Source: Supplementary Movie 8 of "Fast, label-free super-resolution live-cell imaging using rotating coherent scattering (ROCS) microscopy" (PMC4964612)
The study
The authors build a microscope that images unlabelled living cells by scattered laser light (488 nm). The beam hits the coverslip at a shallow angle (total internal reflection) and circles through 360° during each camera exposure; the reflected beam is blocked (dark field). They apply it to J774 mouse macrophages and to helical bacteria.

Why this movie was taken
It is cited with Movie 7 as an example of live macrophage imaging. Single panel, no fluorescent marker. Brightness reports light scattered near the coverslip where the refractive index changes; areas of uniform index stay dark. The black-red-yellow colours are a display scale for intensity. The text gives 23 ms between images (44 Hz), but the file seems to hold each image about twice and has no clock, so the real duration is unsure. In the related figure a bright spot beside the cell is a 350 nm glass bead; whether all the spots here are beads is not stated. Scale bar 2 µm.

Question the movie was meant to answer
Does the scattered-light pattern of a living macrophage change over time, and if so where and in what way?

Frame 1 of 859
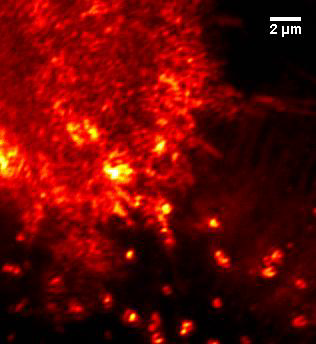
A J774 macrophage is pressed against the glass, and the movie samples only the thin layer beside the coverslip: the ventral membrane, the actin cortex beneath it, and any organelles close enough to scatter the light. In macrophages generally, this layer is restless. Actin filaments assemble and turn over within seconds to minutes, short-lived adhesions form and dissolve, motors carry vesicles, and filopodia and ruffles probe for particles to engulf. With no label, scattering cannot name molecules; the experiment asks whether this pattern changes, and where.

At the start the cell is well spread, its underside filled with a fine mesh of scatterers that probably combines cortex, membrane folds and small vesicles. A few dense clusters, about 1–2 µm across, scatter far more strongly; they could be packed granules or lysosomes, ingested particles, or places of especially close contact. Near the margin a rounded dark area with a scattering rim could be a fluid-filled vacuole. Thin, straight processes leave the edge, consistent with filopodia or retraction fibres. Compact spots lie beyond the main cell body, and one string meets its margin; some may be beads, but uptake cannot be inferred. One frame cannot yet show which parts move.

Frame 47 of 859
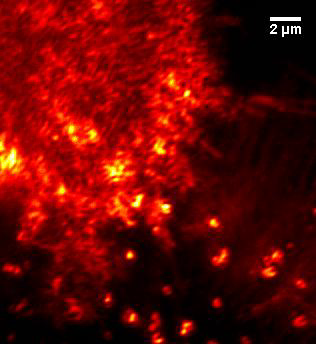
The macrophage's ventral layer is moving everywhere on a fine scale, while its larger organisation holds. The mesh between the dense clusters differs at each sampled moment, yet the clusters stay in place and only their internal grain changes, as if anchored or caged by the cortex. Spots outside the cell and the straight processes barely shift, so stage drift cannot explain this, and a fixed J774 cell filmed by the same method shows no such evolving pattern, so living structure rather than optics must be moving. Vesicles jostled by heat and motors, membrane height fluctuations and actin reorganisation could all contribute; later work with this method judges actin reorganisation the most likely source of J774 cortex activity [PMC8975811], though coherent scattering turns even nanometre-scale shifts into new patterns.

Slower changes occur near the lower margin. An elongated scatterer strengthens by about frame 24 and persists, perhaps a granule nearing the glass, and the beaded string dims at its tip. The vacuole-like outline is now less distinct, weakening that reading. Outside the cell, one doublet turns to a new angle at almost every image without leaving its site, suggesting a particle pair tethered at a point and turned by Brownian motion.

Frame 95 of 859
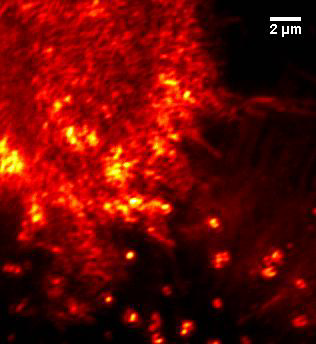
The macrophage is now reorganising the ventral layer along its lower margin, a slower and more directional change than the mesh flicker. The elongated scatterer there tilts step by step from steep to nearly horizontal between frames 47 and 79. Its neighbours strengthen until a row of bright grains about 4 µm long lines the margin. A granule or vesicle pair turning in the cortex while others settle closer to the glass would fit, as would the membrane there tightening its contact; interference between close scatterers could mimic some of the rotation.

Elsewhere scatterers gain and lose visibility locally. One inner spot fades by frame 63, a cluster near the lower left margin strengthens from about frame 79, and a new pair is distinct by frame 95, perhaps vesicles entering or leaving the illuminated layer. The central cluster compacts, then loosens without leaving its site, so its contents shift while the whole stays held. Just off the right margin a faint, blurred spot appears, perhaps the end of a thin process touching the glass. Isolated spots outside stay put, and the doublet keeps turning through all orientations, supporting tethered Brownian motion.

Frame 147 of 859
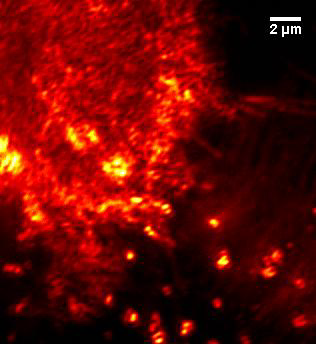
The macrophage keeps its main ventral structures in place while exchanging material within and around them. The inner scatterer pair that had just appeared is a faint streak by frame 104 and is lost in the mesh by 112. Such a short stay fits vesicles dipping into the illuminated layer and leaving again, though a change in interference could also erase them.

The central cluster loses its upward arm by about frame 121 and ends as a rounded group about 2 µm across. Its two-lobed neighbour holds its site and shape, so the cell is not simply sliding. Mesh below that neighbour darkens from about frame 121, perhaps because membrane lifts slightly or granules move away.

Along the lower margin, the row persists but becomes thinner and more continuous, so it outlasts the flicker. Just outside it, a scatterer brightens from about frame 130, possibly a particle or vesicle drawn closer to the glass; no uptake is visible. The spot off the right margin brightens and its outer end moves outward by about 0.2–0.3 µm, consistent with a filopodium beginning to extend along the glass. The doublet outside keeps turning on its site.

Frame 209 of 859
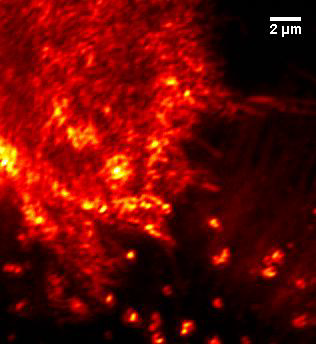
The macrophage is remodelling its dense ventral clusters from within while keeping them at the same sites. The two-lobed cluster, steady until now, loses its right lobe from about frame 178 and is a dimmer, more even patch by 209. The central cluster dims near frame 178, then re-forms around one strong core with a weaker rim. Granules shifting in height or rearranging inside a caged group would do this, though altered interference could contribute.

Just above the two-lobed cluster, a new group emerges by about frame 188 and strengthens, perhaps vesicles arriving near the glass; nothing visibly travels there from the fading lobe.

At the periphery, the spot beside the right margin stretches into a short streak by about frame 168, and its outer end goes on advancing, by nearly 0.4 µm over this interval. Such steady outward growth fits a filopodium extending along the glass, or one being laid progressively down onto it. Below the lower row, the faint mesh grows more distinct, probably thin lamella coming closer to the glass, without clear advance of the edge.

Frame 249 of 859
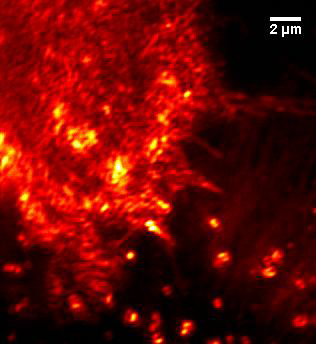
The macrophage's dense ventral clusters keep cycling through internal arrangements without dispersing. The formerly two-lobed cluster regains strong scattering from about frame 222, as bright grains around a dimmer centre. Its earlier fading was therefore reversible, which favours caged granules shifting in height or position, or altered interference, over permanent loss of contents. The central cluster loses its weak rim by about frame 229 and ends drawn out lengthwise, on the same site.

The lower margin changes more clearly. Its row of grains breaks up from about frame 236, so that arrangement was temporary, while the scatterer just outside brightens further. By about frame 245 a thin straight process, about 2 µm long, runs from beside that scatterer toward the lamella, probably a filopodium or retraction fibre now lying near the glass. In the lamella below, the mesh brightens and sharpens into roughly parallel bands about 0.7 µm apart, probably membrane folds or ripples close to the glass, though interference from a sloping membrane could also make bands. On the right margin, the filopodium's tip advances another 0.2 µm and its shaft becomes more continuous with the cell. The doublet keeps turning on its site.

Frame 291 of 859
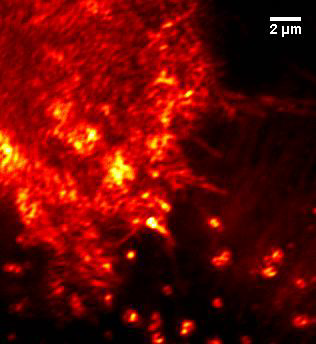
The macrophage is consolidating its central ventral cluster while the neighbouring one holds a ring-like arrangement. The central cluster opens into separate grains around frames 256–263, then closes from about 270 into a broader, denser patch on the same site. More granules probably settle near the glass or pack closer, though nothing is seen arriving and interference could contribute. The neighbouring grains stay around a dimmer centre throughout, longer than the flicker lasts. This suggests a real structure about 2 µm across, perhaps granules around a vacuole or phagosome, or a podosome-like contact; scattering alone cannot decide.

In the lower lamella, which goes on brightening, the parallel bands break into short grains from about frame 270, so they were transient, as expected for shallow membrane ripples relaxing or changing height. At the nearby margin, the bright scatterer fuses from two streaks into one head with a tail by frame 256 and then holds, and the thin straight process beside it persists. The right-hand filopodium keeps extending steadily, its tip about 0.3 µm farther out by frame 291, while the doublet outside keeps turning in place.

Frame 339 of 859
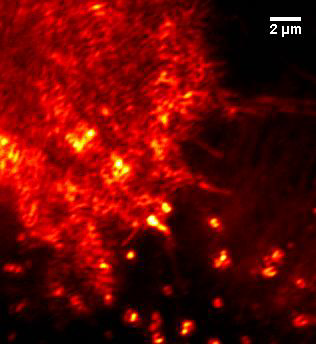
The macrophage's two main ventral clusters become smaller and more sharply grained while staying on their sites, so the consolidation of the central one was temporary. Its broad patch lasts to about frame 315, then shrinks to a few tight grains by 339, probably as surrounding granules lift from the glass or the membrane loosens there. Its neighbour's ring opens into a V by frames 331–339, so the closed ring was only one arrangement of a loosely held group; whether something inside shapes it remains open. The group above them fades from about frame 299.

Between the clusters and the lower left margin, a compact scatterer flares at frames 321–323 and is dim by 331, as expected for a vesicle briefly nearing the glass, or for momentary constructive interference. In the lower lamella, fine bands return weakly from about frame 315 along its right side. Beside the persistent head-and-tail scatterer, the neighbouring pair resolves into one round spot. The right-hand filopodium gains another 0.3 µm, so its tip now lies about 1.5 µm beyond where it was near frame 75, an almost constant advance that favours growth along the glass over a single lowering event. Outside, the doublet still turns in place.

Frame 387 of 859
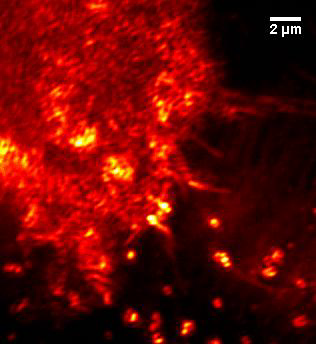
The macrophage again reshuffles its two main ventral clusters without moving them, now in opposite directions. The central cluster packs into one strong core by frame 347, then loosens from about 371 into a rounded group of separate grains about 2 µm across. Its neighbour keeps the V until about 363, then fills in to a compact wedge. Because they change out of step, a uniform drift in focus or in the cell's height is unlikely; local granule movement or membrane height change probably drives each, with interference contributing.

Up and to the left of the wedge, a chain of grains emerges from about frame 363 and persists, perhaps vesicles settling near the glass. In the lower lamella, bands about 0.5–0.6 µm apart sharpen again from about 363, supporting recurrent membrane ripples. The right-hand filopodium stops extending near frame 350 and begins to draw back slightly, while its base scatters more strongly, so the root has probably come closer to the glass.

Outside, a thin process at least 3 µm long appears by about frame 361 and swings sideways until, by 379–387, its free end lies against the spinning doublet. This looks like a filopodium sweeping over the glass; it is held at its far end, away from the cell body, so its owner is unclear. The doublet is not carried off.

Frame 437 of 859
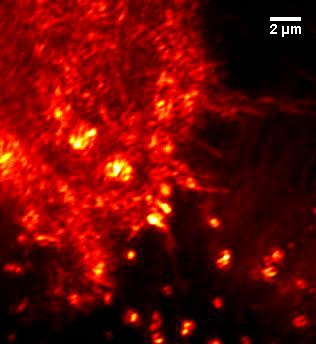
The macrophage is drawing scattering material together at several fixed sites in its ventral layer. The central cluster briefly opens around a dark gap near frame 404, then repacks into a denser core that is strongest by 437. The gap's short life again favours loosely caged granules over a lasting ring. The wedge-shaped neighbour keeps its lower core while its upper arm separates, so it reopens toward the earlier V. Beside it, the chain of grains gives way to one compact grain from about frame 404, perhaps a vesicle held near the glass while the others lift away.

At the lower right margin, a round scatterer appears above the persistent bright pair by frame 420 and stays. The bright root of the filopodium contracts into a compact spot almost in place, while the tip withdraws by about 0.15 µm, the start of a slow retraction. The thin straight process beside the bright pair has shortened to a stub. In the lower lamella, bands blur into grains after about frame 412. Outside, the sweeping process continues past the doublet, having moved about 2 µm sideways by 411, and fades by about 433, so it probably lifted out of the illuminated layer; the doublet keeps turning on its site.

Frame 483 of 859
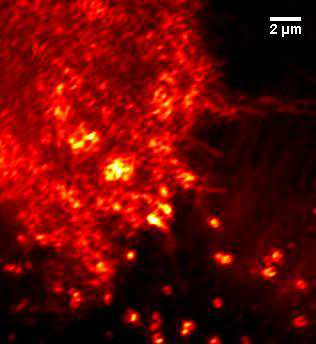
The macrophage is now losing the dense arrangement at one long-lived ventral site. The group at the far left, strong since the first frame but gradually weakening, keeps its core to about frame 452, drops from 460 and by 483 is broad mesh. Its granules have probably spread out or lifted from the glass, or the membrane there has loosened. Since the central cluster stays strong throughout, general dimming or focus drift is unlikely; interference could still exaggerate the local loss.

The central cluster partly fills its dark gaps around a lasting core, while its wedge-like neighbour breaks into a zigzag of smaller grains from about frame 460, again on the same site. Beside it, a short two-part chain returns at 445, so the earlier single grain was only one arrangement of a changing group.

At the right margin, the filopodium retracts about 0.15 µm further while its bright root shifts some 0.4 µm toward the cell and breaks into grains; the dimmer shaft still joins them. Below the shaft, a short side process appears from about frame 441, reaches toward an isolated spot by 453–459, and then draws back to a stub by 483, like a probing filopodium that does not capture it. The round scatterer above the bright pair shrinks.

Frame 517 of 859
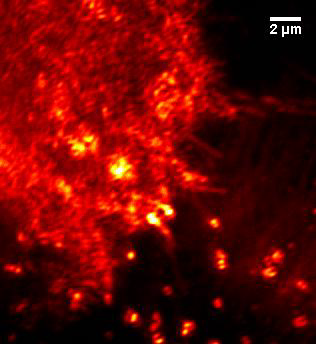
The macrophage is condensing its central ventral cluster again while the neighbouring group opens, so the two are still rearranging independently. The central cluster's separate grains draw into one intense core with a weaker fringe from about frame 500. Caged granules packing closer or settling toward the glass would do this, with interference contributing. The neighbour keeps a slanted bar until about 511, then splits into a lower core and an upper arm, one more return toward its V.

At the right margin, the filopodium has stopped retracting and its shaft and tip hold, while the junction with its root brightens from about frame 490, as if more of the base now lies near the glass. The short side process beneath it shrinks and is almost gone by 511, so its excursion was brief.

In the lower lamella, a bright grain fades by about 506 into fine mesh without distinct bands. The doublet outside keeps turning through all orientations on its site, consistent with tethered Brownian motion.

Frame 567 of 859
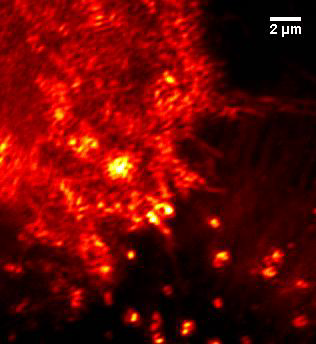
The macrophage is drawing its lower lamella out of the illuminated layer while it packs more scattering material into the central ventral cluster. Along the lamella's right side, the mesh that reached an isolated spot beyond the edge darkens and shortens by roughly 0.3–0.5 µm, leaving a gap by frame 567 while the spot holds. A compact grain appears near that edge from about frame 534 and persists. Local retraction, or lifting of a thin margin, would fit; the contrast cannot separate them.

The central cluster broadens from a tight core into a dense patch about 2 µm across from around frame 550, while its neighbour breaks into small, dimmer grains, again out of step. Near the upper right margin, an oval group loses its strong lower grains from about frame 550, keeping one at its top. Since all this happens alongside the central gain, local changes in granule position or membrane height are likelier than focus drift. The filopodium-like process keeps its shaft as its root disperses into finer mesh.

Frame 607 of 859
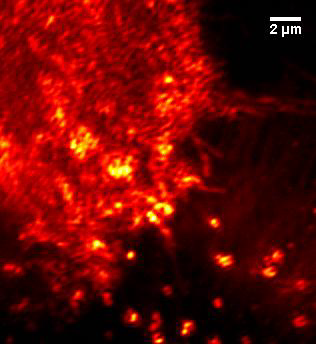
The macrophage is rebuilding the ventral cluster beside the central one while the central group loosens, so their balance has reversed. The neighbour's small grains gain an upper tier by about frame 580 and become a strong rounded group about 2 µm across by 600. The central patch spreads until about 587, then separates into a row of upright grains. Granules moving within their cages or local membrane height changes fit, with interference contributing; no visible transfer links the two.

At the right margin, a new compact group emerges from about frame 587 and persists, probably granules settling near the glass. Beside it, a thin curved process outside the edge brightens gradually and is clear by 587–605, perhaps a filopodium lowering onto the glass or bending into view. The older process's dispersed root gathers into a bright streak again, so that loss was reversible.

In the lower lamella, the compact edge grain fades by about 587 while another, nearer the cell, strengthens, and diffuse mesh spreads slightly outward, favouring a flexible margin changing height over steady retraction. The doublet still turns on its site.

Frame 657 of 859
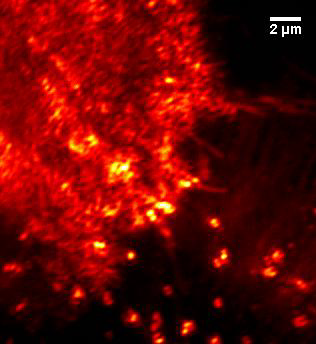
The macrophage reopens the ventral cluster beside the central one, which lasted as a filled group only briefly. Its upper grains weaken by about frame 624, leaving a crescent around a dimmer centre that holds to 657. Because this cluster keeps returning to an open V or crescent at nearly the same site, some lasting scaffold or low-scattering body, such as a vacuole, may be shaping it. The central cluster again behaves independently: its upright row spreads into a patch about 2 µm across by 624–640, then draws back to a slanted core, probably as outer granules or membrane lift from the glass.

Above the crescent, a bright grain fades around 624, then a slanting line of grains builds from 640. Such local loss and gain fits granules changing height, with interference contributing. At the right margin, the filopodium-like process holds while its root condenses from a streak into two compact grains by about 649. The new group above it stretches and dims, while the curved process is strongest near 641 and still present at 657. At the lower right margin, the lower member of the long-lived bright pair shrinks and dims. The doublet still turns on its site.

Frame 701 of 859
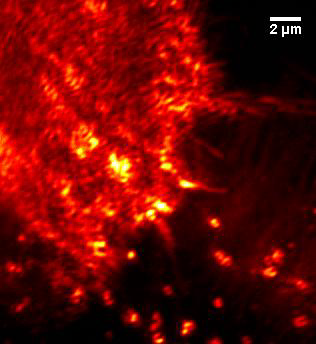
The macrophage keeps the cluster beside the central one open for most of this interval, which strengthens the case for a lasting scaffold or low-scattering body inside it. Its scattering stays arranged around a dimmer centre while two grains sharpen on the rim from about frame 679; by 701 smaller grains fill its upper side. The central cluster keeps changing independently: it broadens near 672, opens at the top by 686, then gains an upper-left grain at 694 and packs into a steep, intense core, as caged granules shifting height or position would do, with interference contributing.

At the right margin, the filopodium-like process regains a continuous, tapered root from about 672, so the two grains were a temporary state of its base, while the curved process above it fades from about 660 and is nearly lost by 700, probably lifting off. Of the bright pair below, the lower member keeps dimming. The thin process that has run out from this margin since the first frame keeps its length; only its first micrometre changes, as a grain there spreads into a smooth streak, making it look continuous. In the lower lamella, one bright grain becomes two stacked bars from about 665, with renewed fine banding around them, consistent with another change in membrane height. The doublet still turns.

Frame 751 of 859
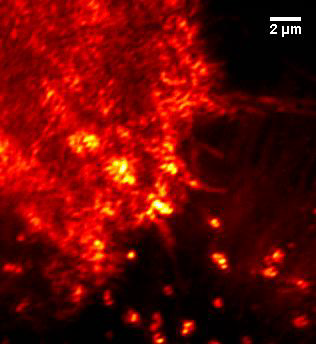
The macrophage adds a lower lobe to its central ventral cluster while the neighbouring one loses its lower half, so the two still rearrange independently. The central core grows a tail from about frame 718, which becomes a distinct bright grain by 743 as the core loosens. The neighbour keeps a dimmer centre crossed by a slanted bar until about 734, then flattens to a short upper row by 751. Its open form therefore lapses again, so any low-scattering body inside is not always visible; granules or membrane lifting from the glass would hide its lower rim, with interference contributing.

Just above the central cluster, a grain emerges by 718 and has mostly faded by 743–751, consistent with a vesicle visiting the illuminated layer. A grain to the lower left is lost by 718.

At the right margin, the filopodium-like process keeps its shaft and tip while its root splits by 718, then shrinks to a dim spot, probably as the base lifts. The group above it strengthens late. The thin process below persists, and the doublet outside still turns on its site.

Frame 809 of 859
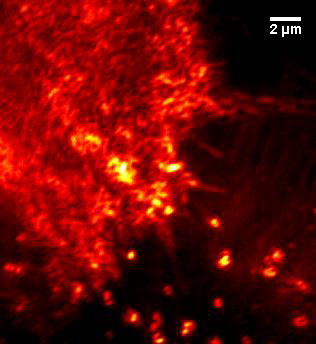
The macrophage is breaking up one of its most persistent margin structures while strengthening the one just above. At the lower right margin, what remains of the bright pair, by now mainly its upper member, holds to about frame 770, then separates into several compact grains by 790–809. It was therefore probably a packed group of granules rather than one solid particle, though changing interference could also split it. The group above condenses from about 780 into an intense bar about 1.5 µm long that reaches the margin, probably granules or membrane settling near the glass; no transfer between them is visible.

The central cluster becomes a rounded group around a bright core by 780–799, then tightens into a slanted core by 809. Its neighbour dims to an arc by 790, then regains an oval rim around a darker centre, so the open form recurs again at nearly the same site.

In the lower lamella, the stacked bars disappear into fine mesh by 799. The filopodium-like process holds its shaft and tip, and the doublet outside still turns on its site.

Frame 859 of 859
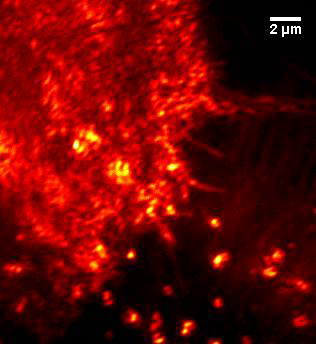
The macrophage ends the movie still rearranging its two main ventral clusters out of step, within about 0.7 µm of where they began. The central cluster's slanted core opens around a dark gap by frames 817–826, then becomes a dimmer row of upright grains from about 842. Its neighbour first keeps mainly an upper bar, then gains a lower-left grain from 842 that is strongest at 859, probably a granule settling near the glass, with interference contributing.

At the margin, the intense bar shortens to a compact grain by 859, so that gain was brief. Below it, the near end of the thin, long-lived process strengthens, probably as it lowers onto the glass, while the filopodium-like process regains a tapered root. Two grains persist at the lamella's edge from about 834.

Overall, the pattern changes on three scales: fast flicker throughout the ventral layer, slower local remodelling at clusters, lamella and process bases, and directed movement of a few thin processes, without clear advance of the broad edge or particle uptake. The doublet outside turns freely on its site to the end.

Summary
The macrophage holds a stable large-scale layout against the glass while membrane, cortex and probably vesicles rearrange within it. Coherent scattering magnifies nanometre-scale shifts, so the fine mesh flickers throughout. Without a clock, frame numbers are the safest timing; at 23 ms per image the movie would span roughly 10–20 s, depending on whether images are duplicated.

Two ventral clusters, each about 2 µm across, persist from frame 1 to 859 and repeatedly pack, open and refill, often out of step; they wander by at most about 0.7 µm. A dense group at the far left, strong from the start, weakens after about 150 and is diffuse mesh by 483. At the right margin a filopodium extends about 1.5 µm at a nearly constant pace (frames 75–341), draws back about 0.4 µm by 490, then holds while its root changes. Another thin process outside sweeps about 2 µm sideways past a particle doublet (361–433), and a short side process probes toward a spot and withdraws (441–511). The lower lamella brightens by more than half between 209 and 437. Part of its margin darkens by 567, then partly reappears by 607. No clear advance of the broad edge or particle uptake is visible.

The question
Yes, the pattern changes, and the movie shows this clearly. Fine mesh differs across the ventral surface between closely sampled frames (1–47). Slower changes concentrate in the clusters (249, 437, 657, 859), the lower lamella (249, 567, 607) and the margin and its processes (75–490, 790–859). Isolated spots outside shift by less than 0.1 µm in all, so stage drift cannot explain this, and out-of-step clusters argue against focus drift alone. The paper's fixed J774 cell, imaged the same way, shows no evolving pattern, only image-to-image noise, so the change needs a living cell. The freely turning doublet shows that thermal motion alone can also act here, outside the cell.

The movie answers only partly in what way the cell changes. Without a label, granule movement, membrane height change, actin remodelling and interference cannot be separated. Later work with this method considers actin reorganisation the most likely source of cortex activity in J774 cells, and notes that vesicles scatter strongly while flat membrane hardly scatters [PMC8975811]. The uncertain frame rate prevents firm speeds.

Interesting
The cluster beside the central one repeatedly returns to an open form (249, 339, 657, 809). Granules may be caged around a vacuole or phagosome, or it may be a podosome-like contact. I am moderately sure the structure is lasting, but unsure of its identity. ROCS combined with LysoTracker, or with LifeAct and vinculin, could tell.

The right-hand filopodium's tip advances about 0.57 µm per 100 frames (75–341), which would be roughly 0.25–0.5 µm/s if the 23 ms interval holds. Such a straight advance fits actin-driven growth, with moderate confidence, but a process zipping down onto the glass would look alike. Its root brightens, splits and recovers (387–859) while the shaft stays joined. LifeAct with calibrated TIRF, and a verified clock, would separate growth from lowering.

The lower lamella forms parallel bands roughly 0.4–0.8 µm apart, clearest near 229–269 and visible again near 363–387 and 669–709. They could be membrane ripples driven by actin or tension, with low confidence, because mesh elsewhere under the cell can be nearly as aligned and a sloping membrane can create interference bands. Changing wavelength or angle should shift interference bands; actin or myosin inhibitors would test the drive.

